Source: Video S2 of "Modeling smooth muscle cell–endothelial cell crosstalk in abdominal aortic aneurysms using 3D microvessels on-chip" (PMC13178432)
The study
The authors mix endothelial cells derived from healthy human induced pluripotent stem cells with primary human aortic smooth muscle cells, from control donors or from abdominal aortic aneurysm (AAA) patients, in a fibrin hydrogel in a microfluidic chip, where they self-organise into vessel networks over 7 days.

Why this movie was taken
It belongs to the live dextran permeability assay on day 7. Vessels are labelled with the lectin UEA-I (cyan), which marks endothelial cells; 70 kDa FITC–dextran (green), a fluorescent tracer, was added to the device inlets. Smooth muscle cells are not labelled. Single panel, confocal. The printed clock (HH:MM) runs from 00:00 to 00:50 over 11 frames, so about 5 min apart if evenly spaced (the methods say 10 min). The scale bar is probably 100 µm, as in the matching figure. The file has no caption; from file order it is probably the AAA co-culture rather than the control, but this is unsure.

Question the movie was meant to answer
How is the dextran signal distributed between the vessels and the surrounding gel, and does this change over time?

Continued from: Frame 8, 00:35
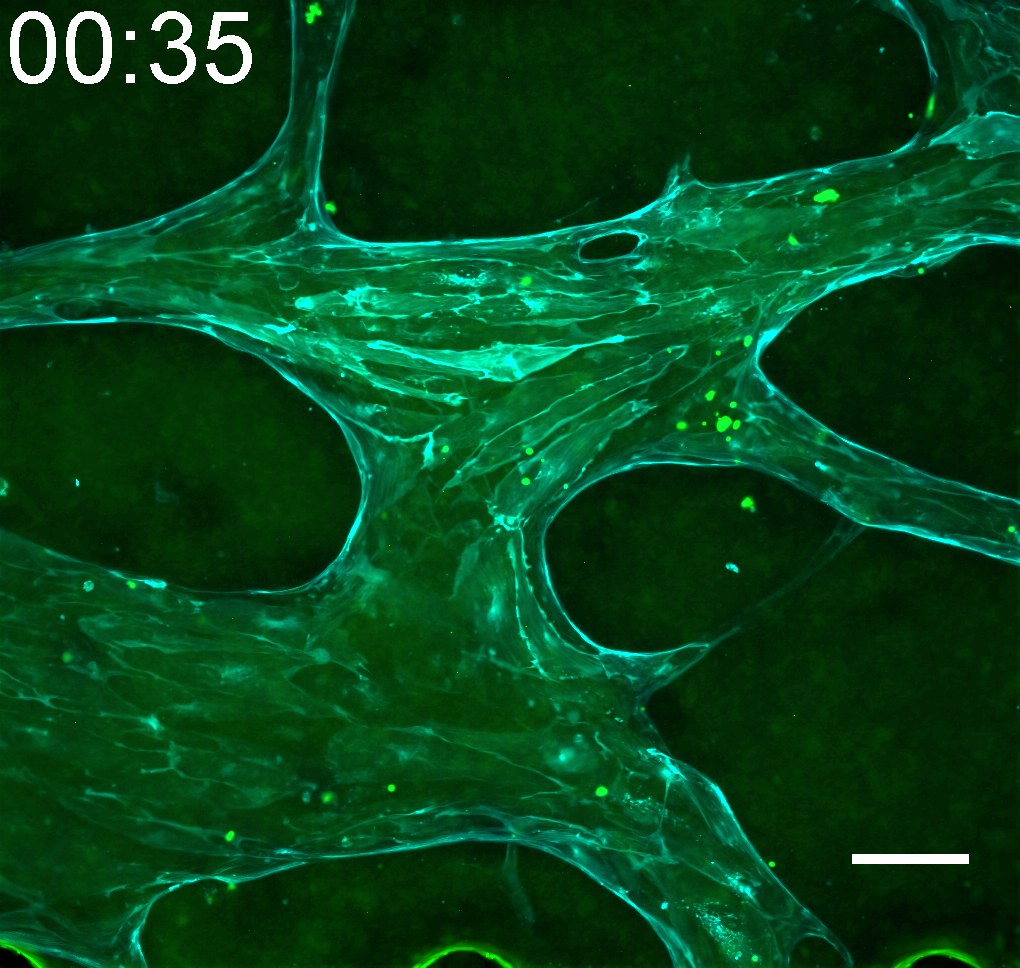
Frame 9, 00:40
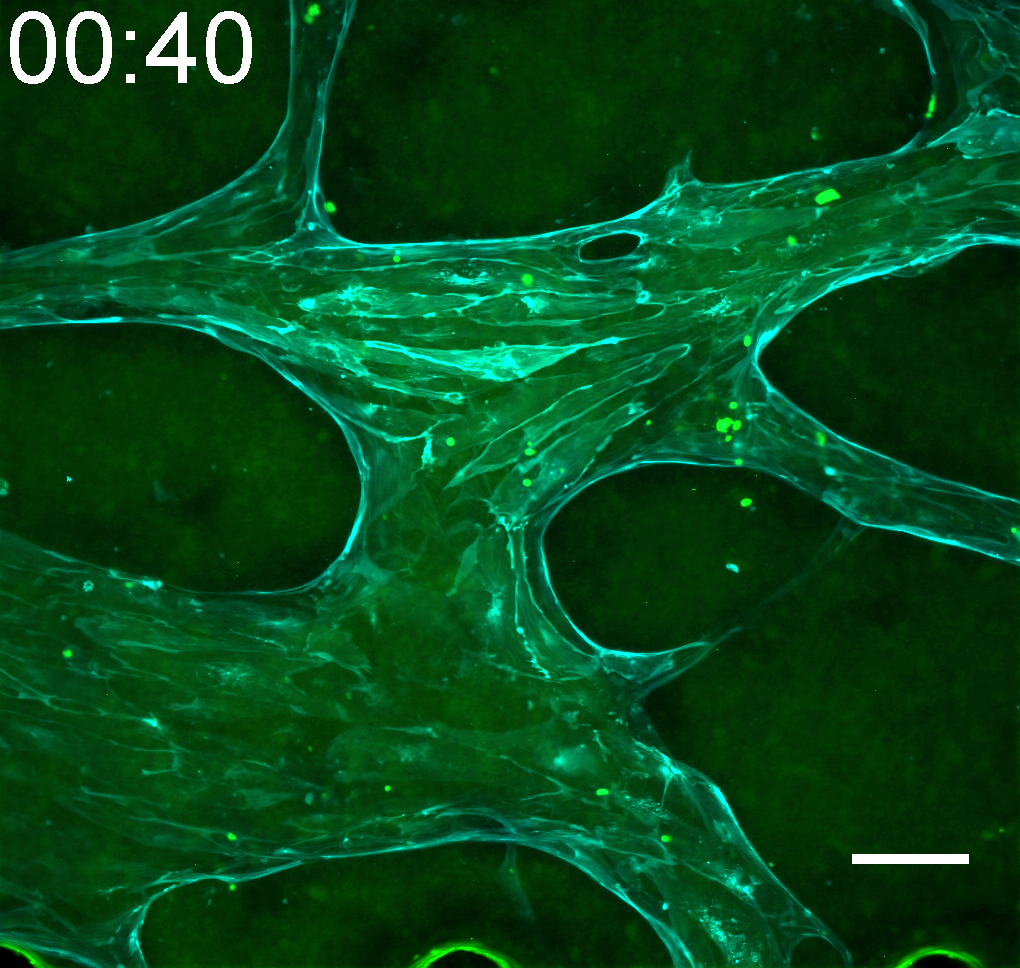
Dextran now rises on both sides of the endothelium. Every gel island brightens by a clear step, to nearly a third of the lower vessel's starting signal, and for the first time the vessels as a whole brighten slightly too. Loss from the lumens has therefore ended, and new tracer is reaching this plane, probably through refilling from the inlets, with out-of-focus light from the filling gel possibly adding to the lumen signal.

The haze is faintest right beside several vessel walls, up to about a third lower than toward the middle of the enclosed island, the reverse of what a strong leak through the nearby lining should give. Tracer arriving from another depth or from the device edges is therefore plausible, although dense matrix or unlabelled smooth muscle cells hugging the vessels might also exclude dextran. The lectin-lined post brightens over the movie much as the larger islands do, so its small size has neither hastened nor prevented filling.

The oval end of the lectin-poor spindle cell persists without visible leakage. Beside it, a lectin-bright patch now forms a distinct ring about 10 µm across, perhaps a vacuole, a membrane fold or a small opening seen end-on. The lectin-bright body in the right-hand branch slides another 8–9 µm. At the branch point, several satellite particles fade while the core stays sharp, which may be a change of focus rather than departure.

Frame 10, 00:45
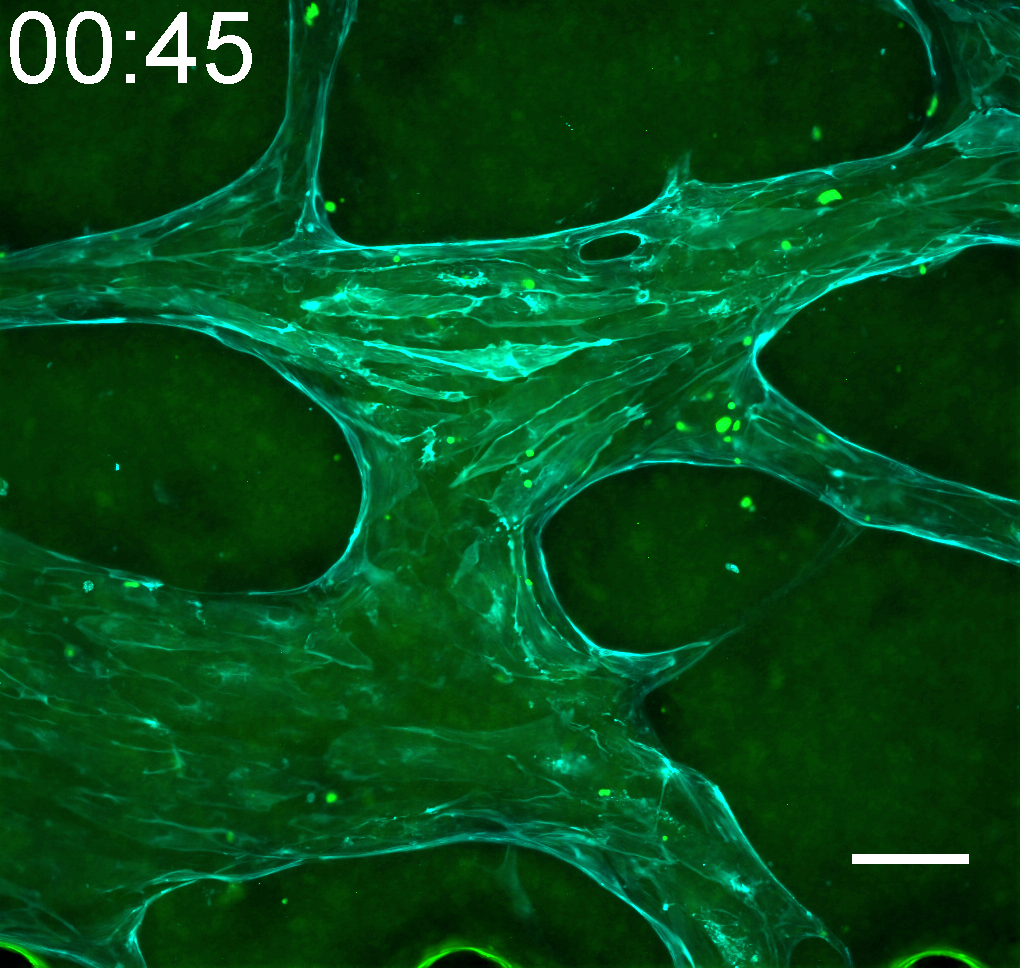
Dextran continues to build up in the gel: every island rises again, to about a third of the lower vessel's starting signal, and the vessels gain slightly. Little contrast is left between the gel and the wide lower vessel. The steady pace, without a plume, says that tracer supply to the gel goes on even though the visible difference across the wall has almost gone. The dim margin beside several walls persists, arguing against strong local leakage there, but the small lectin-lined post has filled with the rest.

The rounded end of the lectin-poor spindle cell is again one smooth outline and has slid a little farther along the upper channel, so the oval was probably a passing constriction near its tip. The neighbouring lectin ring keeps its dark centre, so it is a lasting structure. The lower corner of the left gel island and the edge of the large upper island move another 1–2 µm into the lumen. No visible gap opens in the outer walls.

At the right-hand branch, satellite particles that had faded are visible again at the same spots, so they had not been washed away; they are probably stuck to the lining and passing in and out of focus. A few specks newly appear over gel islands. They look too large to drift through fibrin pores, so they may lie at another depth or inside migrating cells.

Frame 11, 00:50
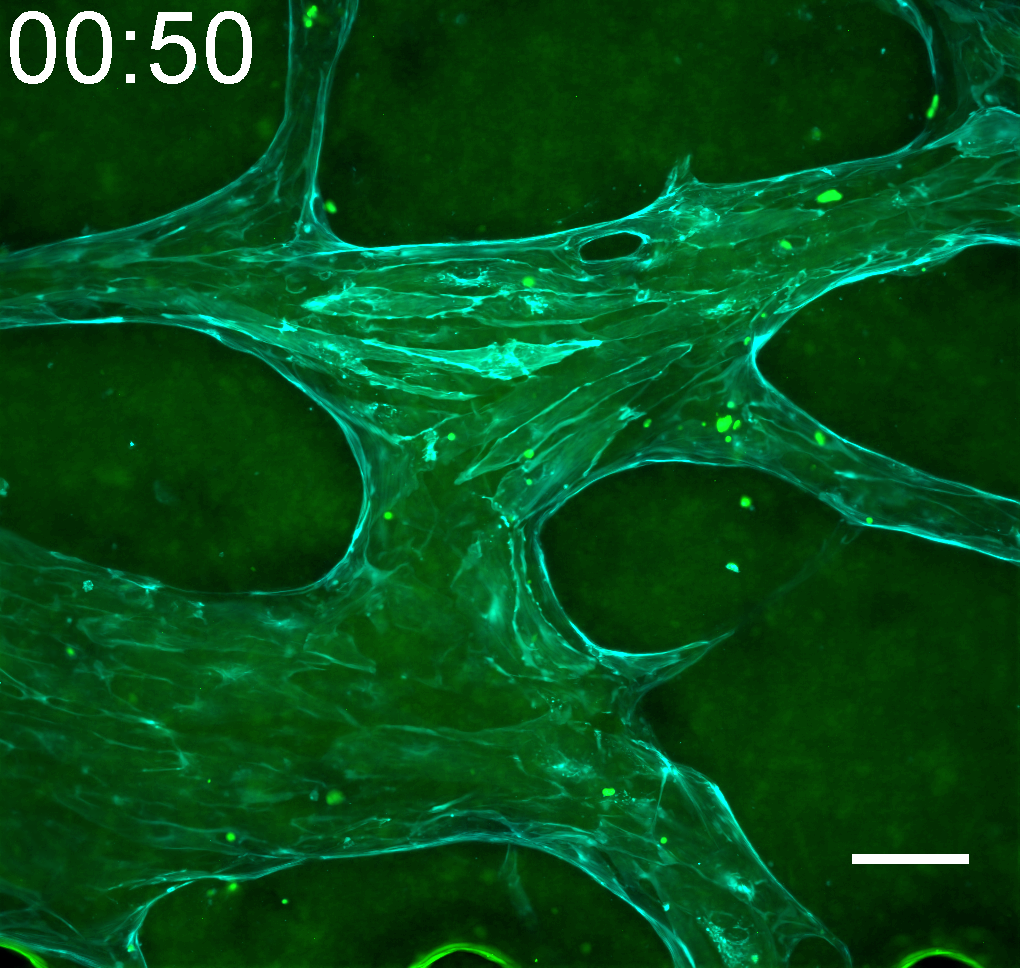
The gel gains dextran to the end. Every island brightens again, to somewhat over a third of the lower vessel's starting signal, and the vessels rise slightly with it. The gel and the wide lower vessel are now nearly alike, while the upper channel stays somewhat brighter. Several wall margins remain dim and no plume appears, but the post has filled. Across the movie the lumens lost much of their tracer in the first 15–25 minutes, probably partly by washout or mixing, while the gel filled steadily and diffusely from about 00:10 onward. This argues against one large focal tear, not against a leaky lining, and without a steady lumen concentration it cannot give a simple permeability value.

The thin strand nearly vanishes, partly because its lectin signal drops and partly because the surrounding gel is brighter. The dark, lens-shaped area in the upper channel is the same lectin-poor spindle seen throughout; its tip has moved about 15 µm since 00:15, close to 25 µm per hour, a pace that fits endothelial migration within the sheet. The lectin ring beside it remains. The lectin-bright body in the right-hand branch has moved about 40 µm in the last 25 minutes. The lower corner of the left gel island has advanced roughly 16 µm into the lumen since 00:10, so the central junction is narrower than it was.

Some small particles move or disappear, while the branch cluster's core and several neighbours stay where they were at the start.

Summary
Endothelial cells here form branching, dextran-filled vessels in fibrin, and their lining decides how fast tracer reaches the gel. At 00:00 dextran filled the main lumens and most gel was black, except for a haze above the wide lower vessel. By 00:15 that vessel had fallen to about 40% of its starting signal; the upper channel fell later, until about 00:35. Gel filling was visible in several islands by 00:10, in all by 00:20, and then rose in every interval to somewhat over a third of the lower vessel's starting signal. From about 00:35 the lumens stopped fading and brightened slightly. No plume appeared. Meanwhile the lining kept moving: cells slid and some walls crept into the lumen. Smooth muscle cells remained invisible, so their contribution is unknown.

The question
Dextran shifts from strong confinement in vessels (00:00) to weak contrast (00:40–00:50), through early lumen loss and steady, diffuse gel gain. Total signal in this plane fell by about 40% by 00:20 and then partly recovered, so washout and later resupply must add to any leakage; bleaching cannot explain a rise. In the study's other movie, the vessels keep over 80% of their signal and the gel stays almost black for 50 min. The gel filling seen here is therefore not inevitable in this assay, and a more permeable lining is a likely reason, though display settings and supply may differ. That contrast fits this being the AAA culture, but does not identify it. In a related chip, vessels with reduced endothelial–pericyte contact leaked more dextran (PMC9287680). Seepage through many junctions and entry from device edges or other depths remain open. Because the lumen concentration changed, brightness alone cannot give permeability, and one movie per condition cannot show a disease effect.

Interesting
Some walls move inward while gel debris and device edges stay nearly fixed. The lower corner of the left gel island advances about 16 µm from 00:10 to 00:50, and part of the upper channel's outer wall about 10 µm. I am fairly sure of the movement, less of the cause: falling lumen pressure, smooth muscle contraction or endothelial remodelling. At least one wall in the other movie also shifts by several micrometres, so this need not be tied to leakage. Test at constant pressure, with and without a ROCK inhibitor, with smooth muscle cells labelled.

Gel beside several walls stays dimmer than gel farther away, while the small lectin-lined post fills much as the large islands do. A matrix or cell layer might exclude dextran, or tracer may arrive from another depth. Confidence is low; test with raw z-stacks, a smaller dextran, and collagen IV and smooth muscle staining.

The thin strand's base kept dextran until 00:20 while its branch faded to half, then lost it; the strand nearly vanishes by 00:50. It may be a dead-end sprout that is regressing, though focus drift could contribute. Non-perfused segments do regress in a related chip (PMC9287680), though over longer times. Test with z-stacks over hours and a membrane reporter.

